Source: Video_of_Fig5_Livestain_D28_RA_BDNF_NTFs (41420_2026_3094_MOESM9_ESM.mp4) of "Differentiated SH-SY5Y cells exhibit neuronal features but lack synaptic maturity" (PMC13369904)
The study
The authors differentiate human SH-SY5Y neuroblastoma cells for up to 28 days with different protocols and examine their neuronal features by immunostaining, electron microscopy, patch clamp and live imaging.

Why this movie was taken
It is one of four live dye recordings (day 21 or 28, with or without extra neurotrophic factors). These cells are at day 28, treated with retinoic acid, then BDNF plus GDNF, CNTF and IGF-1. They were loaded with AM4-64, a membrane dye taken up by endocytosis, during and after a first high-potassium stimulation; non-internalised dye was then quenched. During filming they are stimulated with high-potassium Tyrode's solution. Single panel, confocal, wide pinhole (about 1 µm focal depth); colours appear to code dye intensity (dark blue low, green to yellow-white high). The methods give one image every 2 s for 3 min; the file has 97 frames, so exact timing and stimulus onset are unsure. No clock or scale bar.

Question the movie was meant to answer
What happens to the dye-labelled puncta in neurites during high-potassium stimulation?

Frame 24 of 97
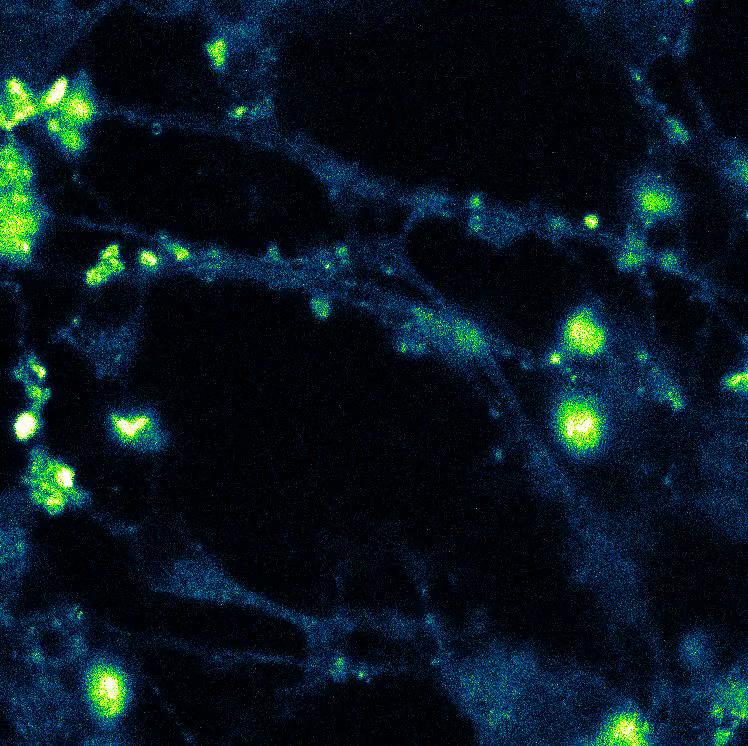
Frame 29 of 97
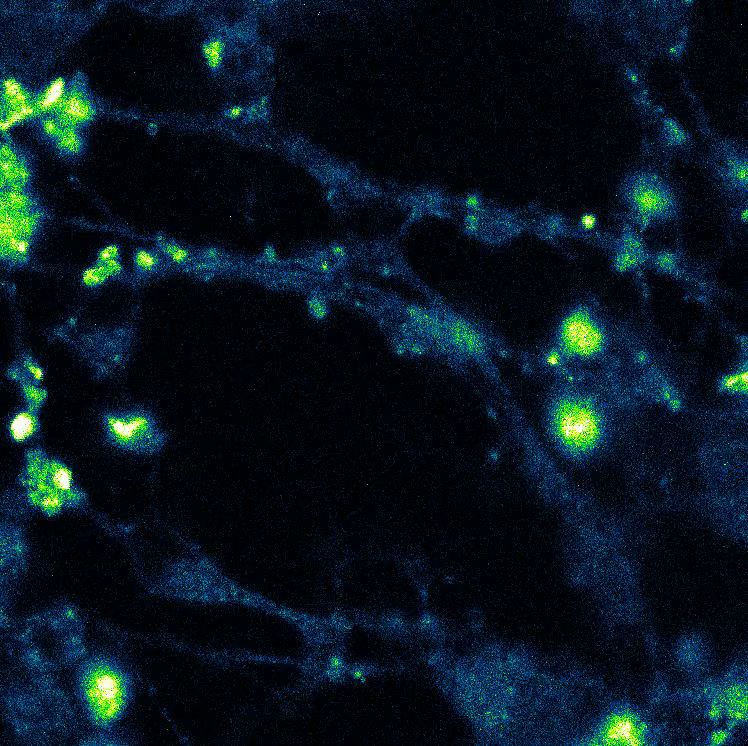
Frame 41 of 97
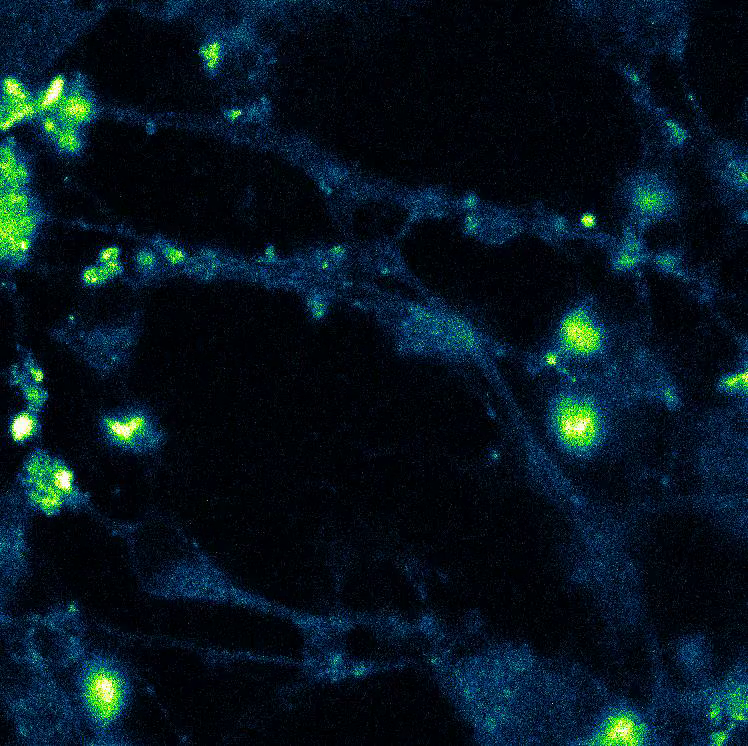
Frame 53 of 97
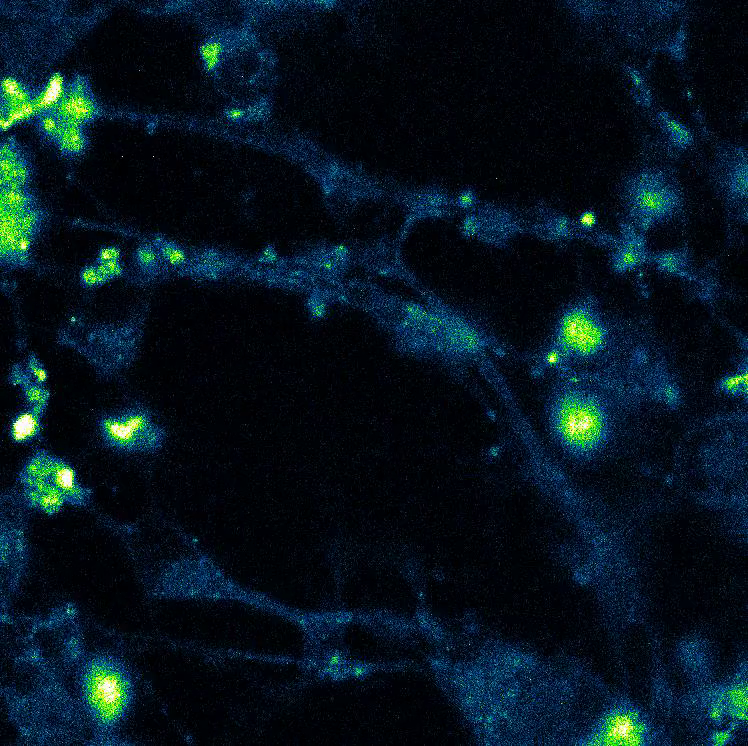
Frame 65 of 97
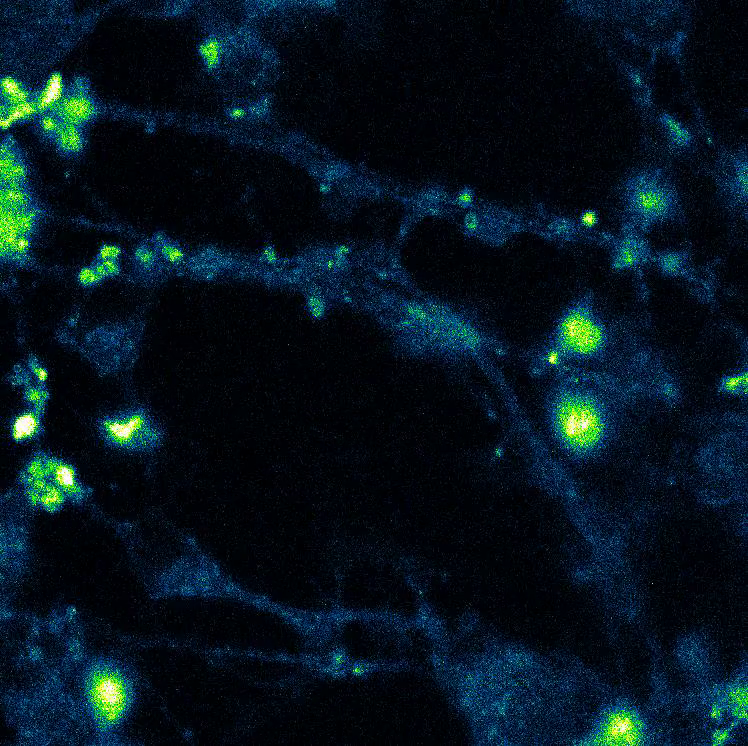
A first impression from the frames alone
One varicosity loses AM4-64 in two steps while its neighbours mostly keep theirs. The frames show this punctum compact and bright early, weaker around frames 22-25, then falling between frames 31 and 36 to a dimmer, rounder disc that stays dim to the end. The flanking punctum, initially weaker, is the brighter one from about frame 36. From established knowledge, depolarisation-driven fusion would empty a vesicle cluster irreversibly and locally. Inference: this could be a small releasable pool, a single large compartment fusing or leaking, or a compact organelle leaving the focal plane and exposing a dim varicosity. The first step precedes the frame 26 jolt, which weakens a simple stimulus-triggered account. Spontaneous fusion is possible.

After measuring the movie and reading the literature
Glowing spot slipped out of focus, not emptied
One dye-filled spot in a nerve-like cell appears to lose almost half its glow during stimulation, but the paper's own before-and-after pictures, which combine many focal depths, show it still bright afterwards, so it most likely just moved out of the thin slice being filmed.

Two tests could not be run: measuring the raw z-stacks, and comparing with unstimulated cells. The key figure was therefore judged by eye.

These neuroblastoma-derived cells were loaded with a dye that marks membrane taken up from outside, then filmed in one thin slice during high-potassium stimulation. A store of releasable vesicles should lose its dye for good. The first reader saw one spot, second in a chain of bright bodies, apparently doing so in two steps.

The main drop is real for this one spot. Between frames 31 and 36 it loses about 40% of its integrated signal while three neighbouring bodies hold steady. Bleaching or display scaling cannot explain so local a fall. The earlier step is about 5% and no clearer than other fluctuations in the trace. The spot does not become wider or rounder; it shrinks.

The release reading conflicts with the paper's own Fig. 5, which shows the same field through many focal depths, before and after stimulation. Afterwards the spot is in its place, at least as bright as its neighbours, although in the late movie it is the dimmest of the four. The picture was taken after the drop: bright bodies at its top edge enter the movie only from about frame 82, and the neighbouring cluster is stretched as in late frames. External dye had been quenched, so refilling is unlikely (inference).

The movie agrees. In a one-frame disturbance at frame 92 this spot loses more signal than any other of 45 tracked, and just afterwards it shows the second-largest rise. It behaves like something at the edge of the slice. Against this, it regains only 44% of its fast drop in the movie, it shrinks instead of blurring, and the field shows no general loss of sharpness at frame 35. A body about as thick as the slice, tilting until only a cap remains inside, would fit; that geometry is untested.

Fast drops also occur in the three other dye movies. Across all four, 13 of 20 regain more than half and 7, this spot included, do not, so I claim a focus shift for this spot only.

The authors already explain such disappearances as vesicles moving in and out of the imaging plane, without singling out this spot in the text or Fig. 5; Figs S12 and S19-22 were not available. A partial true loss beneath the shift is not excluded, but nothing here requires it. This is a focal-plane artefact of a kind the paper already describes.

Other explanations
(a) Exocytosis of a local releasable pool: 0.03. For: local, fast (about 40% in 5 frames), neighbours steady. Against: bright again in the later z-projection; partial rise at 93-97; no organised vesicle pools according to the source text.
(b) One compartment fusing or leaking: 0.02. Same evidence against; external dye had been quenched, so refilling is unlikely (inference).
(c) Compact organelle moving along z inside a dim swelling: a variant of the best explanation, not separable here. Organelle leaving sideways: 0.03; none was seen leaving, and the bright body is in the same chain position in the post image.
(d) Mostly focal shift plus a partial true loss: 0.04 as the reading that matters; not excluded.
(e) Bleaching or display scaling: rejected for the fast drop (neighbours steady); probably contributes to the early slow fading.

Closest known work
PMC13369904 (source; opened): same cells, dye, field and general explanation. Left over: only a trace of one named punctum and its match to Fig. 5.
PMC4824837 (opened in passages): differentiated SH-SY5Y, high potassium, AM1-43 puncta counted as vesicle recycling; counts of puncta, no single-punctum time course in the passages read.
PMC6783566 (abstract only): FM1-43 release at single hippocampal synapses; real release, not focus loss.
PMC7318612 (abstract only): correcting z-motion artefacts in synaptic imaging in mice; same class of artefact, other system.

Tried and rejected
Two-step model: the first step does not stand out. Conserved integral with widening: came out against me, because the area shrinks and the integral falls, so plain defocus blur is rejected. Synchronous focus change: a second punctum (xy 644,359) dropped at frame 35 in the survey, but its fading is gradual over frames 30-45 and it regains only 29%, so it is not used as support. Whole-field sharpness shows no step at frame 35. Recovery in general: 7 of 20 fast drops across four movies do not regain half, so focus shift is claimed only for this punctum. The first survey included edge effects at the movie ends and was replaced by a check. Figure pixels could not be measured (the attempt in a check returned nothing).

